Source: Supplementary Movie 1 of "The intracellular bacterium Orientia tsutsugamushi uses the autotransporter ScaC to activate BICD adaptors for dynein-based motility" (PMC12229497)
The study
O. tsutsugamushi, the agent of scrub typhus, enters mammalian cells, escapes into the cytosol and replicates near the nucleus. The authors ask how bacterial surface proteins interact with host cell machinery, using purified proteins, cultured cells and infections.

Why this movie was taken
It is the live-imaging part of the infection work, looking at individual bacteria in untreated host cells. Purified bacteria were labelled with the dye CellTrace CFSE (green), added to mouse L929 cells and filmed by confocal microscopy at 4 h post infection. Only the bacterial dye is shown; host cell outlines, nuclei and cytoskeleton are not labelled. There is a single panel, with no printed clock. Frames are 5.8 s apart; the file has 101 frames, so about 10 min if each is one time point. Scale bar 5 µm. The white arrowhead was added by the authors; its meaning is not explained in the available text. The bacterial strain is not stated for this movie.

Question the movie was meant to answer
What do individual bacteria do inside host cells at this stage of infection, and does their position change over time?

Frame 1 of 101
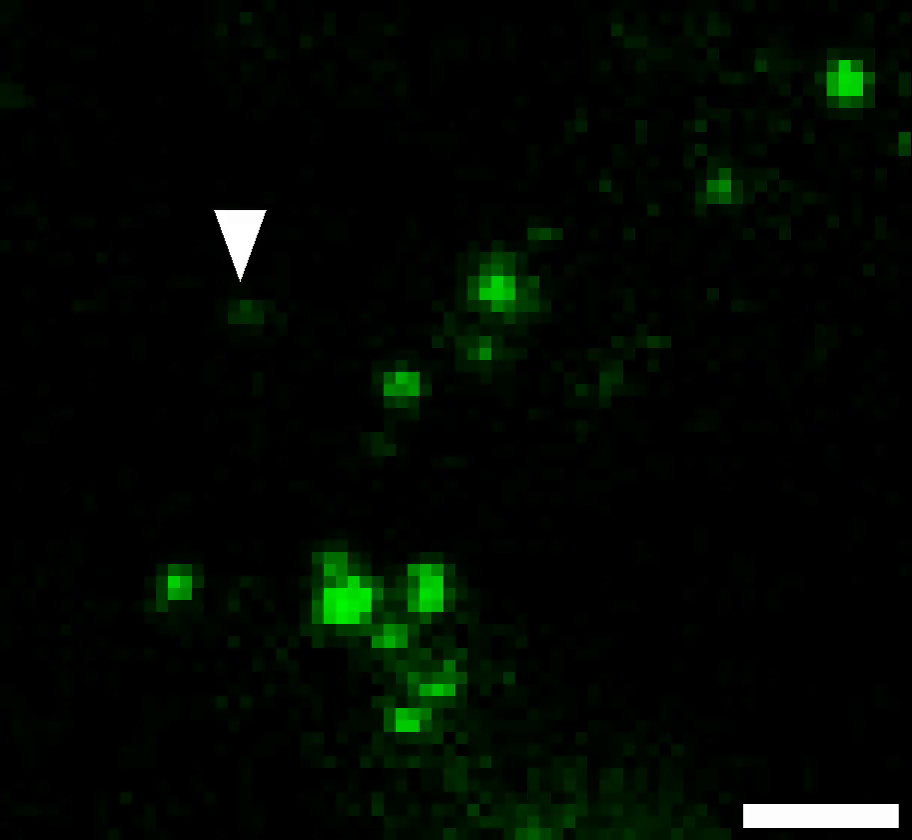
Orientia tsutsugamushi is an obligate intracellular bacterium that lives free in the host cytosol, so to reach its replication site beside the nucleus it must cross a crowded cytoplasm in which a body about a micrometre across diffuses poorly. Earlier work showed that this journey depends on microtubules and dynein, the motor that walks toward the minus ends, usually gathered near the nucleus. The bacterium would need a surface protein that recruits the motor, directly or through a host adaptor. The movie tests whether individual bacteria travel in untreated L929 cells, and whether they do so in directed runs, in jitter, or not at all.

At 4 h, the bacterial population is scattered: several separate CFSE-labelled bodies, about 1–2 µm across and so consistent with single bacteria or small groups, lie apart from a tighter cluster. The cluster may be bacteria already collected near a nucleus, but with no host marker that is a guess, as is whether each bacterium is cytosolic, still in an endosome or outside the cell. CFSE binds bacterial proteins covalently, so it reports position, not viability. The body by the arrowhead is much dimmer, perhaps weakly labelled or partly out of focus. One frame cannot show motion.

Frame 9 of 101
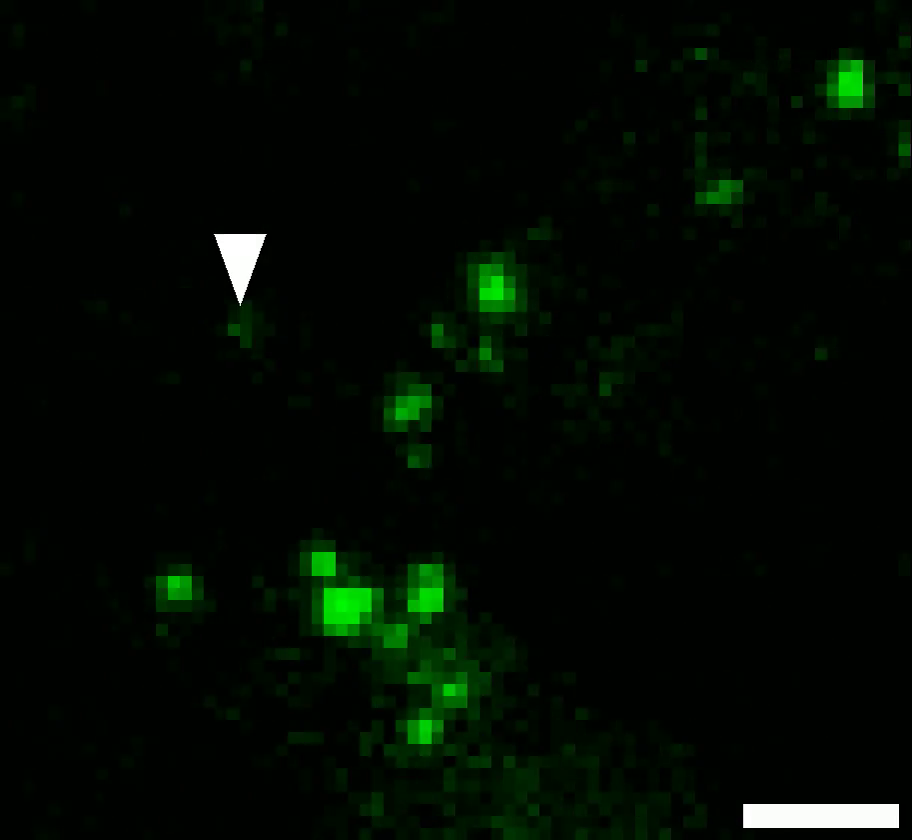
Over about 46 s the bacteria mostly hold their positions, and the few that move creep by roughly a micrometre or less. The dim body under the arrowhead shifts by only about 0.5 µm; because the arrowhead follows it, the authors are evidently tracking this bacterium.

The brightest central bacterium holds still. The intermediate one, between it and the cluster, moves about 0.7 µm toward the cluster, mainly in the last 15–20 s, while the small faint body beside that one slides about 1 µm sideways early on and then slows. At the cluster's edge, a small body separates slightly from its bright neighbour. Several other bacteria stay put, so stage drift or whole-cell movement cannot explain these differences.

Dynein alone walks at roughly 0.5–1 µm/s, but cytoplasmic drag cuts the average to 20–60 nm/s for micrometre-sized cargo (PMC13507173). The intermediate bacterium's 0.04 µm/s creep is therefore not too slow for motors. What is missing is persistence: no bacterium makes a sustained run here. They are probably confined by the crowded cytoplasm, anchored, or only briefly engaged by motors; the small shifts could equally be cytoplasmic jostling.

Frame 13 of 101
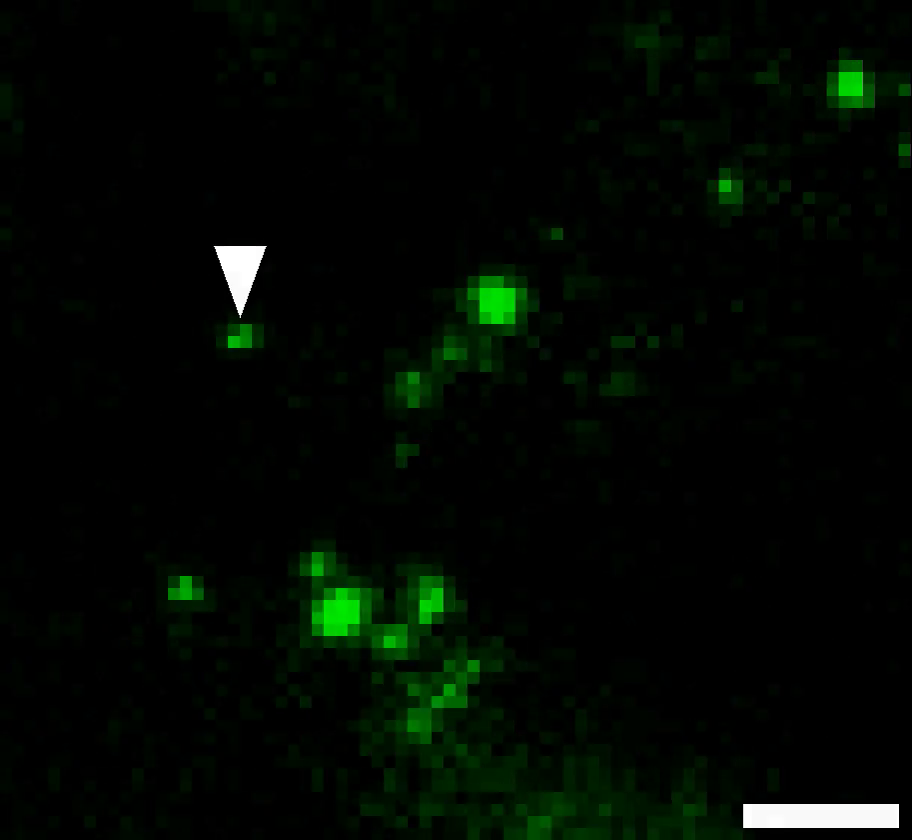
The bacteria still show local, bacterium-specific movement rather than transport across the cell. Over about 23 s, the bright central bacterium advances roughly 0.4 µm toward the cluster, mostly late in the interval. Its neighbour nearer the cluster shifts about 0.6 µm the opposite way, mostly in the first 12 s, then stalls. Such opposed motion rules out a shared drift of stage or cell, and it does not fit both bacteria being hauled inward together. Brief motor engagement is possible, but at about 0.05 µm/s or less, jostling by the cytoskeleton or cytoplasm would also suffice.

The arrowheaded bacterium moves only about 0.3 µm but becomes clearly brighter. CFSE is not replenished, so it has probably moved into the focal plane or turned within it; part of its motion may therefore be vertical and missed here. The neighbour's dimming probably reflects the reverse. The cluster's brightest members and the outermost bacterium hold their places, consistent with anchoring or confinement.

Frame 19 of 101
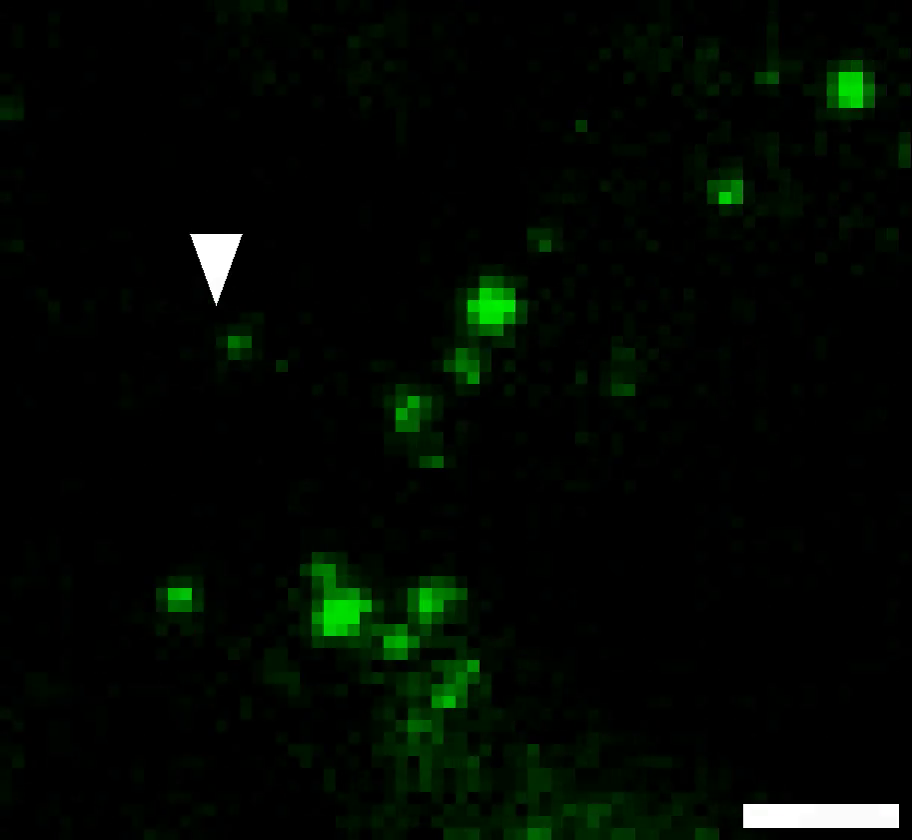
The bacteria remain confined to small regions, and at least one has reversed direction. The bacterium between the bright central one and the cluster, which earlier crept away from the cluster, now moves about 0.9 µm back toward it over about 23 s, then stalls. A fainter body beside the central bacterium shifts similarly, while the central one moves only about 0.2 µm, as do several distant bacteria, so slight shared drift may explain that part. Opposing microtubule motors can move cargo back and forth in other systems, but at roughly 0.04 µm/s this creep fits equally well with tethering and jostling by a restless cytoskeleton.

The arrowheaded bacterium ends within about 0.2 µm of its start, but in between it wanders roughly 0.7 µm out and back while dim for about 25 s, then partly recovers its brightness. Covalently bound CFSE would not bleach and return, so it probably moved out of focus or turned. The arrowhead sits about 0.7 µm to one side of it at the end, so the marker's position alone is not evidence of transport; the bacterium's own signal is.

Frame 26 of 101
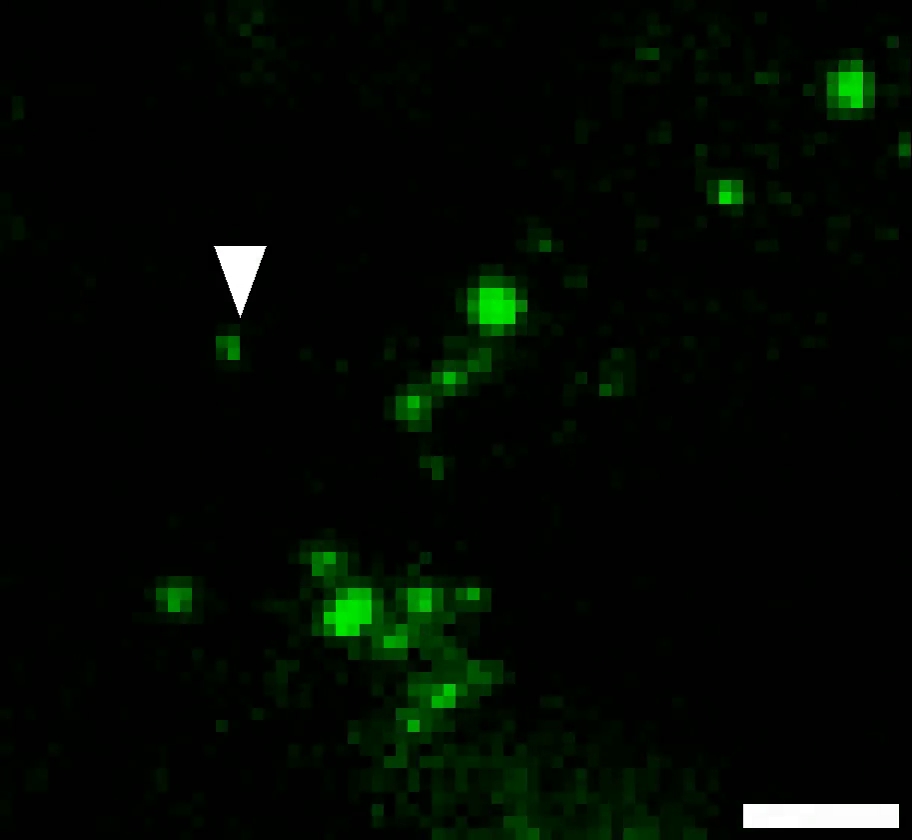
The bacteria still show no long-range transport over these 41 s, but the arrowheaded one makes a marked out-and-back swing. It slides about 1 µm away sideways in the first 17 s, then jumps back by about 1 µm within a single 6 s interval and continues slightly past its start, fading as it goes. It ends only about 0.3 µm from where it began. A swing that fast, about 0.17 µm/s, is more than slow wobble; opposing motor pulls would fit, but so would recoil on an elastic tether.

Beside the central bacterium, the stretched faint signal resolves into two spots: one stays close to the central bacterium, while the other lies about 0.7 µm nearer the next bacterium. Two faint companions were already distinguishable side by side around frame 9, so these are probably the same two bacteria separating again after overlapping, not a division; *Orientia* is known to double over many hours. The resulting line of bodies might follow a shared microtubule, but without a tubulin marker that is a guess.

In the cluster, one member's signal similarly spreads into two spots, clearest in the last frame. The central and outlying bacteria barely move, so these are local movements rather than whole-cell drift.

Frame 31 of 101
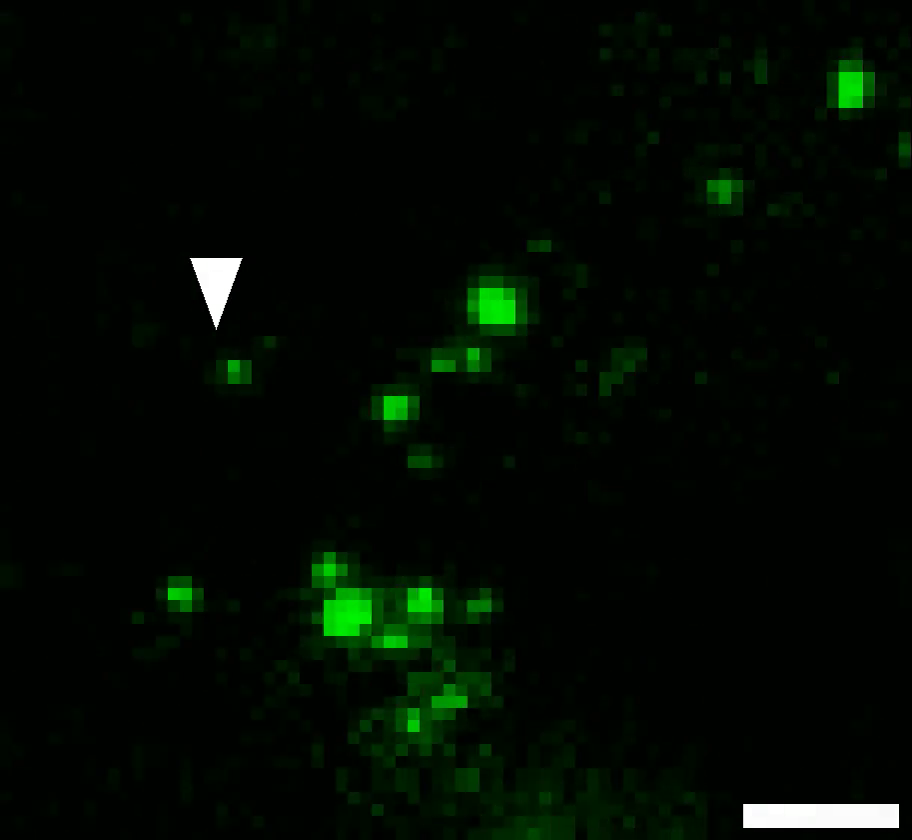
The bacteria still move in brief, local steps rather than sustained runs, and the arrowheaded one steps again after its swing. It shifts about 0.6–0.7 µm, roughly toward the cluster's side, within a single 6 s interval, then wanders within about 0.4 µm and slips slightly back by the end. That is at least 0.1 µm/s, faster than its neighbours' creep. A short motor pull that lets go would fit, but so would release from a tether or a shove from moving cytoplasm. One short step cannot settle which.

The intermediate bacterium slides about 0.5 µm sideways over roughly 6 s, then stalls as a compact spot. The two spots beside the central bacterium stay together but change their angle to each other. The line of bodies has therefore broken up, weakening my suggestion that they share a microtubule. The central bacterium and the brightest cluster member hold still, so these are individual movements, not cell drift.

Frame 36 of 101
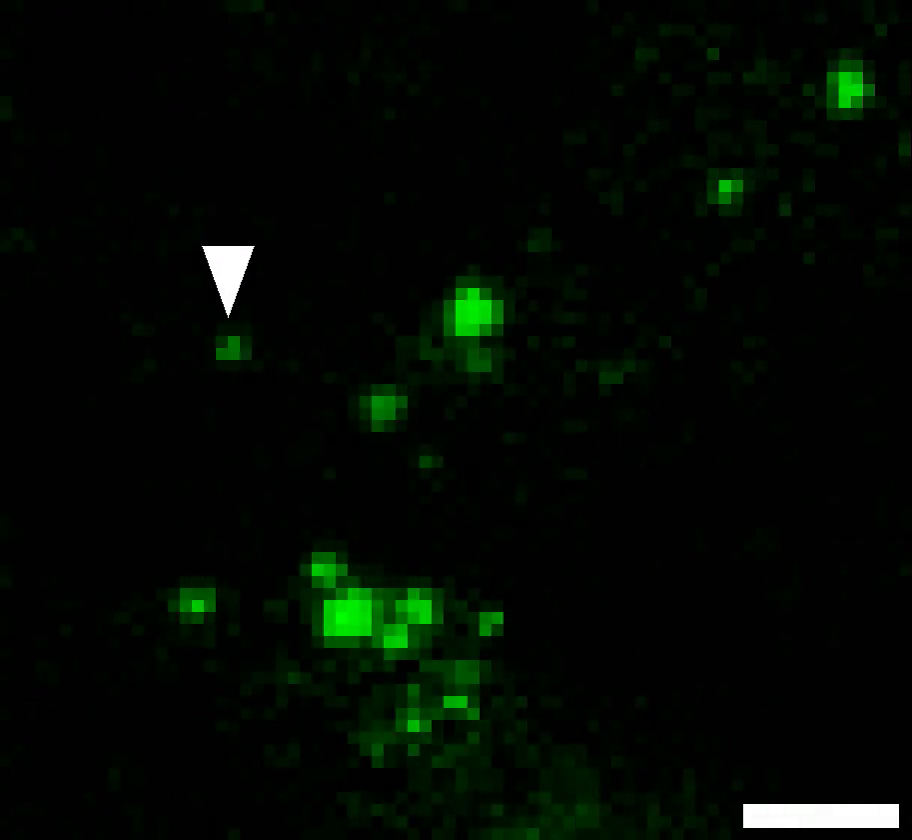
The bacteria are still stepping and stalling, and the arrowheaded one has now reversed its direction. It stays within about 0.3 µm for over 20 s, then shifts roughly 0.5 µm away from the cluster in the last 6 s, undoing much of its earlier step toward the cluster's side. If dynein is pulling it inward, the pull is not sustained; opposing motors, a slack tether or cytoplasmic jostling would all fit this reversal.

The other bacteria step at different times and in different directions. The isolated bacterium beside the cluster approaches it by about 0.5 µm over the first 15–20 s, then stalls. The intermediate bacterium moves about 0.35 µm sideways in mid-interval, and the central one follows the same way by about 0.7 µm, in the last 12 s. Its closer faint companion stays almost in place, so the two are probably not firmly joined. The brightest cluster member and the outermost bacterium hold still, which argues against whole-cell drift.

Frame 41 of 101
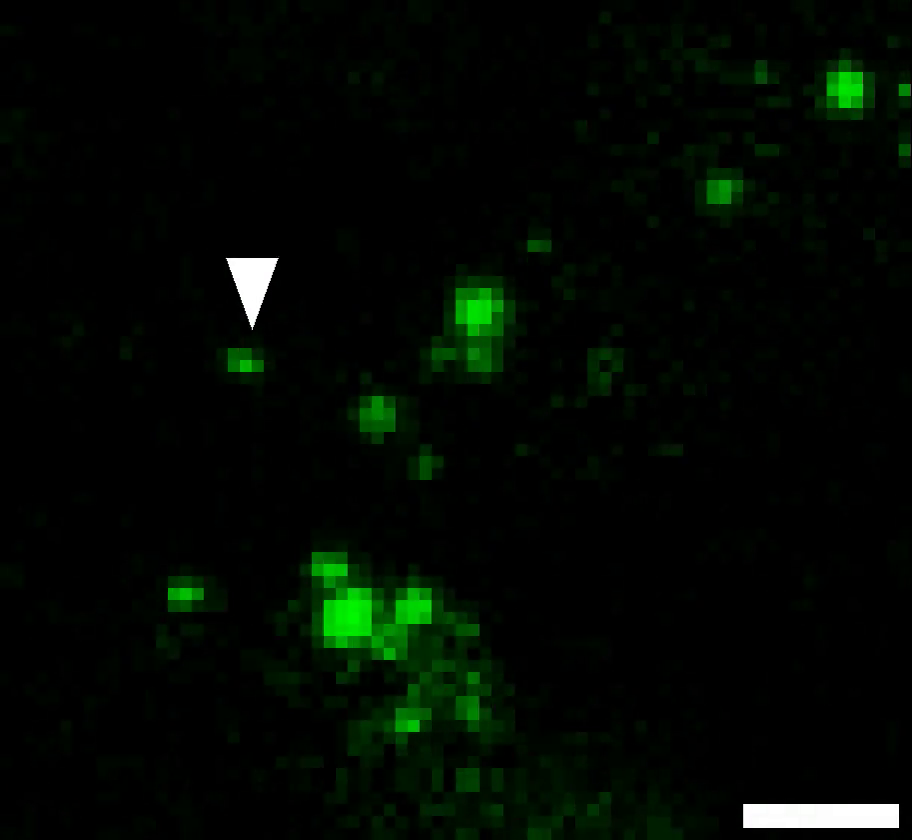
The bacteria are still shifting without committing to a direction, and two reversals strengthen the case for confinement over transport. The isolated bacterium beside the cluster backs away by about 0.4 µm, mostly within the first 12 s, then stalls, undoing most of its recent approach. The arrowheaded bacterium dims, flickers back and forth, then brightens about 0.6 µm from its start, roughly toward the cluster's side; while it is faint its position is uncertain, so this is not a clean directed step. Alternating motor pulls could do this, but so could a loose tether in a moving cytoplasm.

A small body at the cluster's far edge creeps inward by about 0.8 µm over 20–30 s while fading, probably partly leaving focus. At about 0.03 µm/s this is far below dynein's unloaded speed, but it lies within the 20–60 nm/s averages reported for micrometre-sized cargo (PMC13507173), so slowness alone excludes neither motors nor passive creep. The central bacterium and the brightest cluster member barely move, while the second faint companion reappears beside the central one, probably by moving back into the focal plane.

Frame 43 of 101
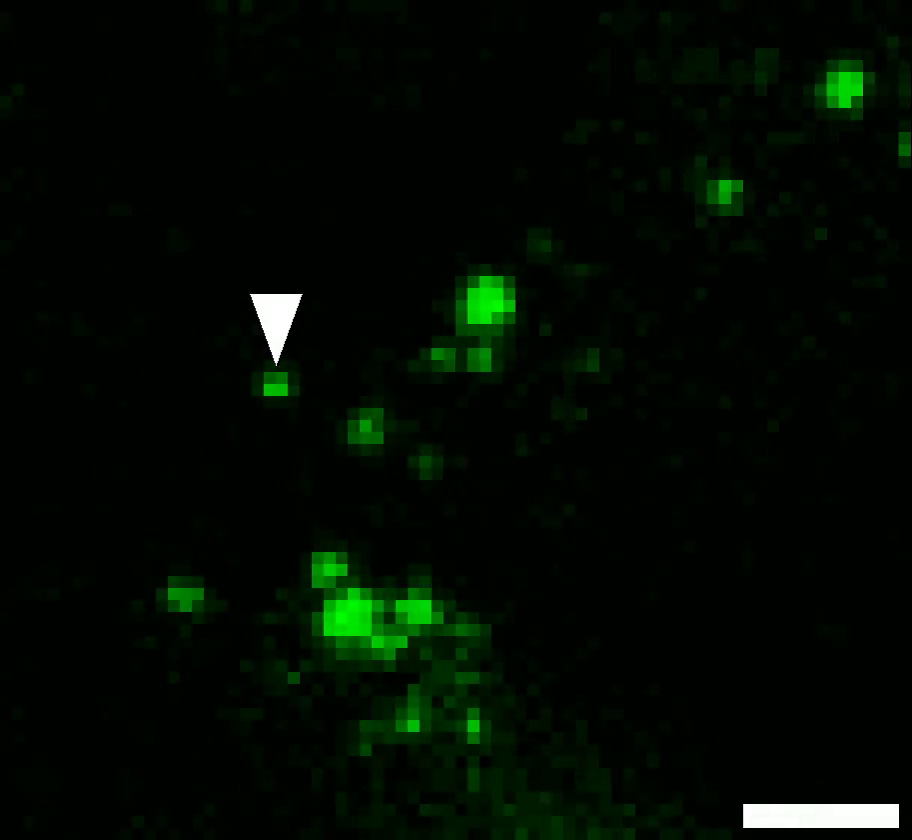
The arrowheaded bacterium now makes two successive shifts that do not turn back. It moves about 0.4 µm in the first 6 s and about 1 µm in the next, ending roughly 1.2 µm away and about 1 µm nearer the cluster. It stays bright throughout, so this is better evidence of lateral displacement than its earlier flickering shifts.

The faster step averages about 0.17 µm/s. That is below dynein's unloaded speed but quick for a micrometre-sized cargo dragged through cytoplasm, which in other cells averages 20–60 nm/s (PMC13507173). Two shifts toward the cluster's side make a motor pull more plausible, but its earlier fast swing reversed, and without microtubules or a nuclear marker, release from a tether or a cytoplasmic shove remains possible.

The intermediate bacterium also creeps about 0.6 µm toward the cluster, while the central one moves about 0.4 µm away, mostly late. With the cluster's brightest member holding still, the step is not whole-cell drift. Confinement is therefore no longer a sufficient description for the arrowheaded bacterium, if this motion continues.

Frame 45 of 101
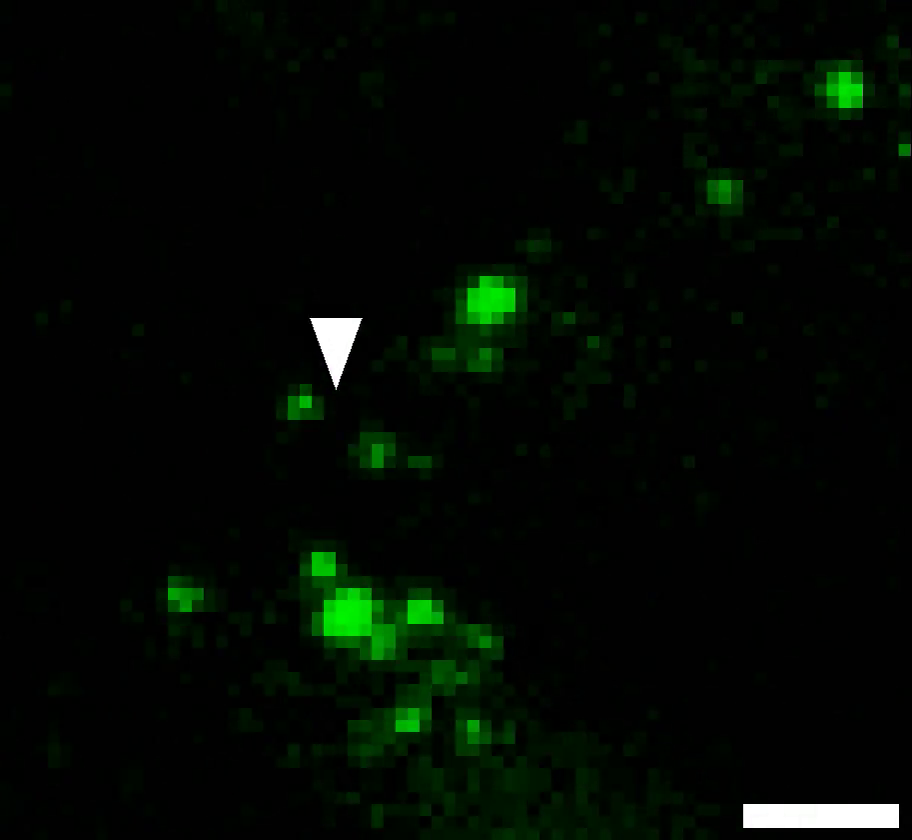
The arrowheaded bacterium keeps going, so this now looks like a short directed run rather than confined wandering. It moves about 0.5 µm in the first 6 s and 0.6 µm in the next, ending roughly 0.8 µm nearer the cluster. With the preceding steps, it has covered about 2.5 µm in 23 s without reversing. A single shove or tether release fits that persistence less well than repeated motor pulls, by dynein if the cluster marks the perinuclear region, which is a guess. The average, near 0.1 µm/s, is well below dynein's unloaded speed but not slow for a cargo this large, since cytoplasmic drag limits micrometre-sized cargo elsewhere to 20–60 nm/s on average (PMC13507173).

The intermediate bacterium also advances about 0.8 µm toward the cluster, mostly in the first 6 s, then nearly stalls. Parallel tracks or local cytoplasmic flow could move both, although the faint body beside it shifts only about 0.2 µm, which argues against broad flow. The central bacterium, the isolated one and the brightest cluster member barely move, excluding whole-cell drift.

